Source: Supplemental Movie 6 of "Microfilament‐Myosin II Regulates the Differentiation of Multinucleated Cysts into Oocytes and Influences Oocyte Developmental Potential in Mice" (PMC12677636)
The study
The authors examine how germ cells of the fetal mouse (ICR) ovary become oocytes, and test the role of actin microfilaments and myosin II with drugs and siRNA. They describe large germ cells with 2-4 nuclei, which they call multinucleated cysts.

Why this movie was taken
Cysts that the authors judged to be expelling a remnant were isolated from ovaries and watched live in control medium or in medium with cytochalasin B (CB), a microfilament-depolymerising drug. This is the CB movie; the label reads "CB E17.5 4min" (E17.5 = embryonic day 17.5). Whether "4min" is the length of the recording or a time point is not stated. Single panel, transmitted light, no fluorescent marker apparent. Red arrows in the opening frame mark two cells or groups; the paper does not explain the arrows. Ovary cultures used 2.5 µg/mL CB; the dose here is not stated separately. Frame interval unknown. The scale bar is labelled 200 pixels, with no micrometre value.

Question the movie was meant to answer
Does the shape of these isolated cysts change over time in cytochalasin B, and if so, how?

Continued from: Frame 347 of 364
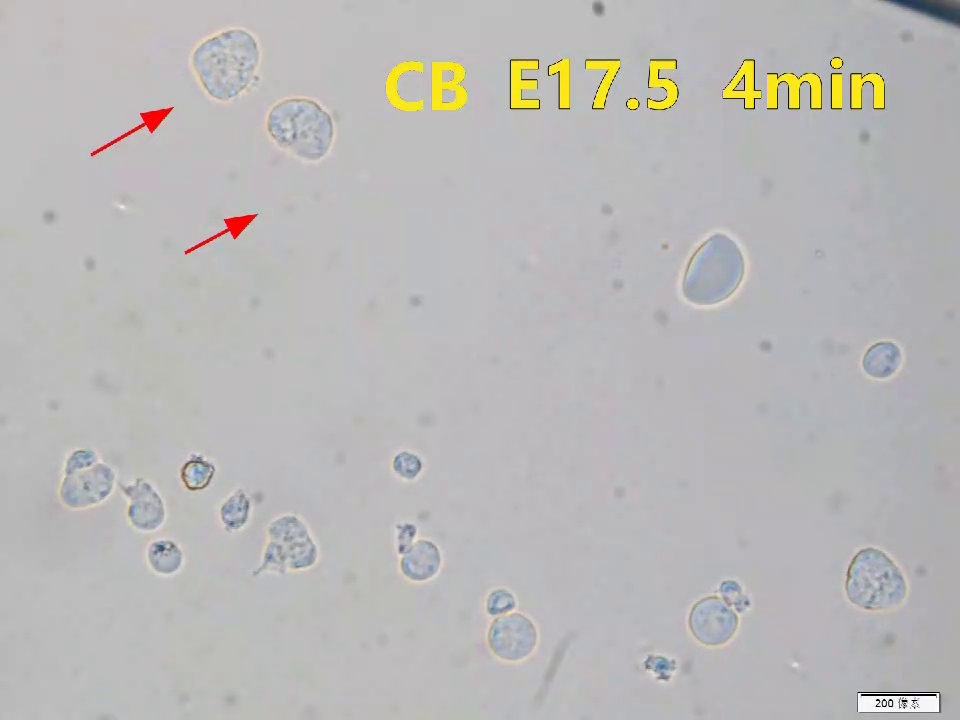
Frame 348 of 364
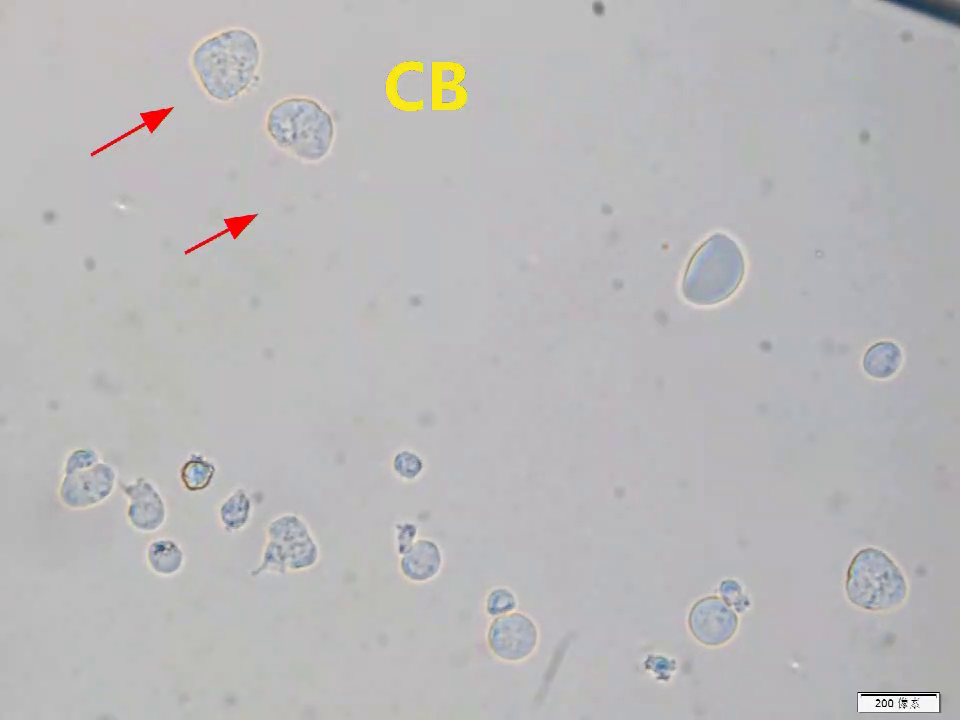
The germ cells do not change over this single frame. The upper arrowed cyst keeps its full outline and small flank projection, the arrowed two-lobed body keeps its notch, and the curved cyst keeps its pointed tail. The round cells still hold their granular clusters, so no remnant is released or taken back in cytochalasin B. Only the caption changes, losing its age and "4min" text, which marks no new stage or treatment.

One frame is too short to show whether tension is relaxing or residual actomyosin is holding these shapes. The stillness does suggest that the larger outline changes seen earlier built up over many frames, through slow remodelling or turning, rather than through rapid contractions.

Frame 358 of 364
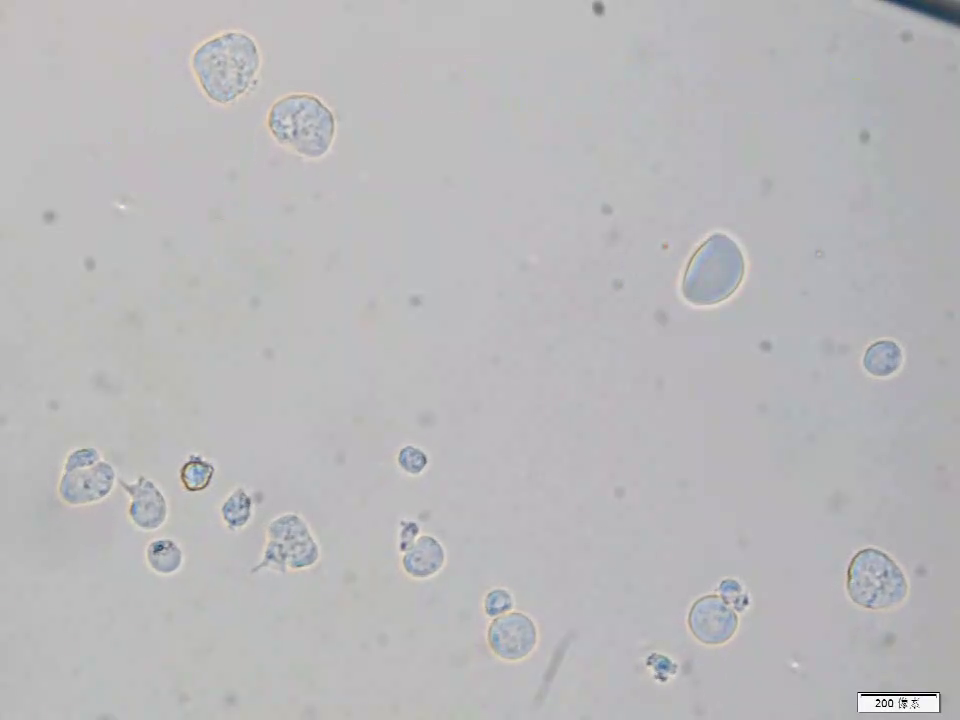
The germ cells make only slight changes over these ten frames, and none divides, rounds up fully or sheds a piece in cytochalasin B. The upper arrowed cyst stays broad with fine projections on one flank. The arrowed two-lobed body looks marginally fuller, with a shallower notch on its lower side. Tension relaxing at the cleft could do this, but the change is small and the body shifts slightly, so a small turn explains it equally well.

One round cell's small, rounded companion swings a little along its edge while the two stay in contact, which again shows loose pairs turning. The curved cyst and its tailed neighbour keep their thin processes, so surface tension has not pulled these in; residual cortex, other cytoskeleton or adhesion probably still supports them. The attached clusters also remain, so expulsion is still not visible, though without the control movie that cannot be credited to the drug.

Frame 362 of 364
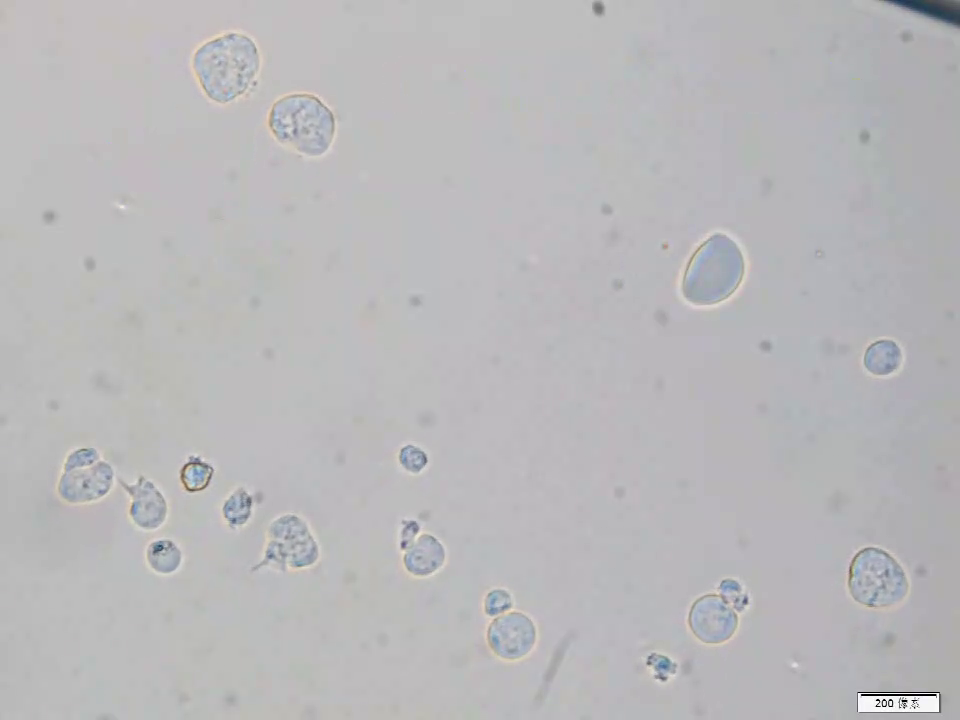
The germ cells hold their shapes over these four frames, near the end of the recording, with only a very slight shared drift. The upper arrowed cyst keeps its full body and flank projections, and the arrowed two-lobed body keeps its shallow notch. The lobes of the curved cyst look marginally crisper, but the change is too small to call renewed constriction, and its thin tail persists.

The round cells still hold their granular clusters or small companions, so in cytochalasin B no remnant has been seen to separate, although some of the knobs and necks that joined them have been drawn in. That fits a weakened actomyosin cortex unable to keep a neck pinched, but some attachments may be dying neighbours that were never going to detach. All three lobed cysts end more compact than they began: the long-to-short axis has fallen from about 1.6 to 1.1 in the upper arrowed cyst, 1.6 to 1.0 in the curved cyst and 1.3 to 1.2 in the two-lobed body. That shared direction favours relaxation of cortical tension over chance turning, though turning adds to it.

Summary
Germ cells can hold lobes and necks when actomyosin tension in the cortex counters surface tension and pressure. Cytochalasin B should weaken this. Here the isolated cells become rounder and more compact, with local clefts and fringes coming and going on the way. The upper arrowed group starts as about three deeply cleft lobes (frame 1, long-to-short axis about 1.6), shortens with its cap sinking in (1.4 by frame 140, 1.3 by 186), regains a ragged, indented flank by frames 249-251 without lengthening, then ends as one full body (about 1.1, frame 362). The arrowed two-lobed body goes from about 1.3 to 1.2 and its notch fades to a shallow hollow. The unmarked curved cyst folds into a compact body with a thin tail (1.6 to 1.0).

Knobs that joined round or oval cells to granular clusters are drawn in (frames 47-140). No piece clearly detaches. Relaxed clefts would explain this, but turning also occurs. All cells step at once between frames 181 and 182, so recording is probably missing there; the frame interval is also unknown, so rates cannot be given.

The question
Yes, cyst shape changes in cytochalasin B, and the net direction is toward fuller, less cleft bodies rather than separation. Frames 1, 140, 297 and 362 show this best for the upper arrowed cyst; frames 1, 140 and 297 show it for the two-lobed one. Frames 186-249 show that surface clefts can return while the body stays compact.

In the companion control movie, with the same E17.5 4min label, most cysts by eye stay elongated and lobed with clusters attached from start to end, and I see no completed expulsion there either. The rounding is therefore linked to the drug movie, but expulsion blocked by the drug is not shown. Rounding is not unique to losing filaments: in the companion movie with jasplakinolide, which stabilises filaments, lobed cells also become round beside smaller bodies. Prior drug exposure is unknown, rotation can hide clefts, and without membrane or nuclear markers, lobes merging cannot be told from adhering cells compacting.

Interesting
First, some attached material may be drawn back. A large round cell's knob becomes a cone (frame 93) and then vanishes (frame 140); the corner pair's bead vanishes too; and the tailed cell's granular end and neck (frame 1) become a continuous tapered process (frame 140), then a short one (frame 347). This could be expulsion reversing, or tilting. Confidence: moderate that knobs are drawn in, low that contents return. Test: membrane dye plus photoactivated cytoplasmic tracer, with control medium.

Second, the upper arrowed cyst's fringe comes and goes (frames 93, 140, 251, 297). Recoverable blebs would imply that some cortex still reassembles in the drug; in fetal germ cells actin builds up as blebs contract [PMC13226715]. Confidence: low. Test: live actin and myosin II reporters with a death marker, imaged in three dimensions.

Third, thin processes persist on the curved cyst and, much shortened, on its tailed neighbour to frame 362, despite surface tension. Microtubules, residual actin or dish adhesion could support them. Confidence: moderate for persistence, low for cause. Test: tubulin and actin staining, nocodazole, and a non-adhesive dish.

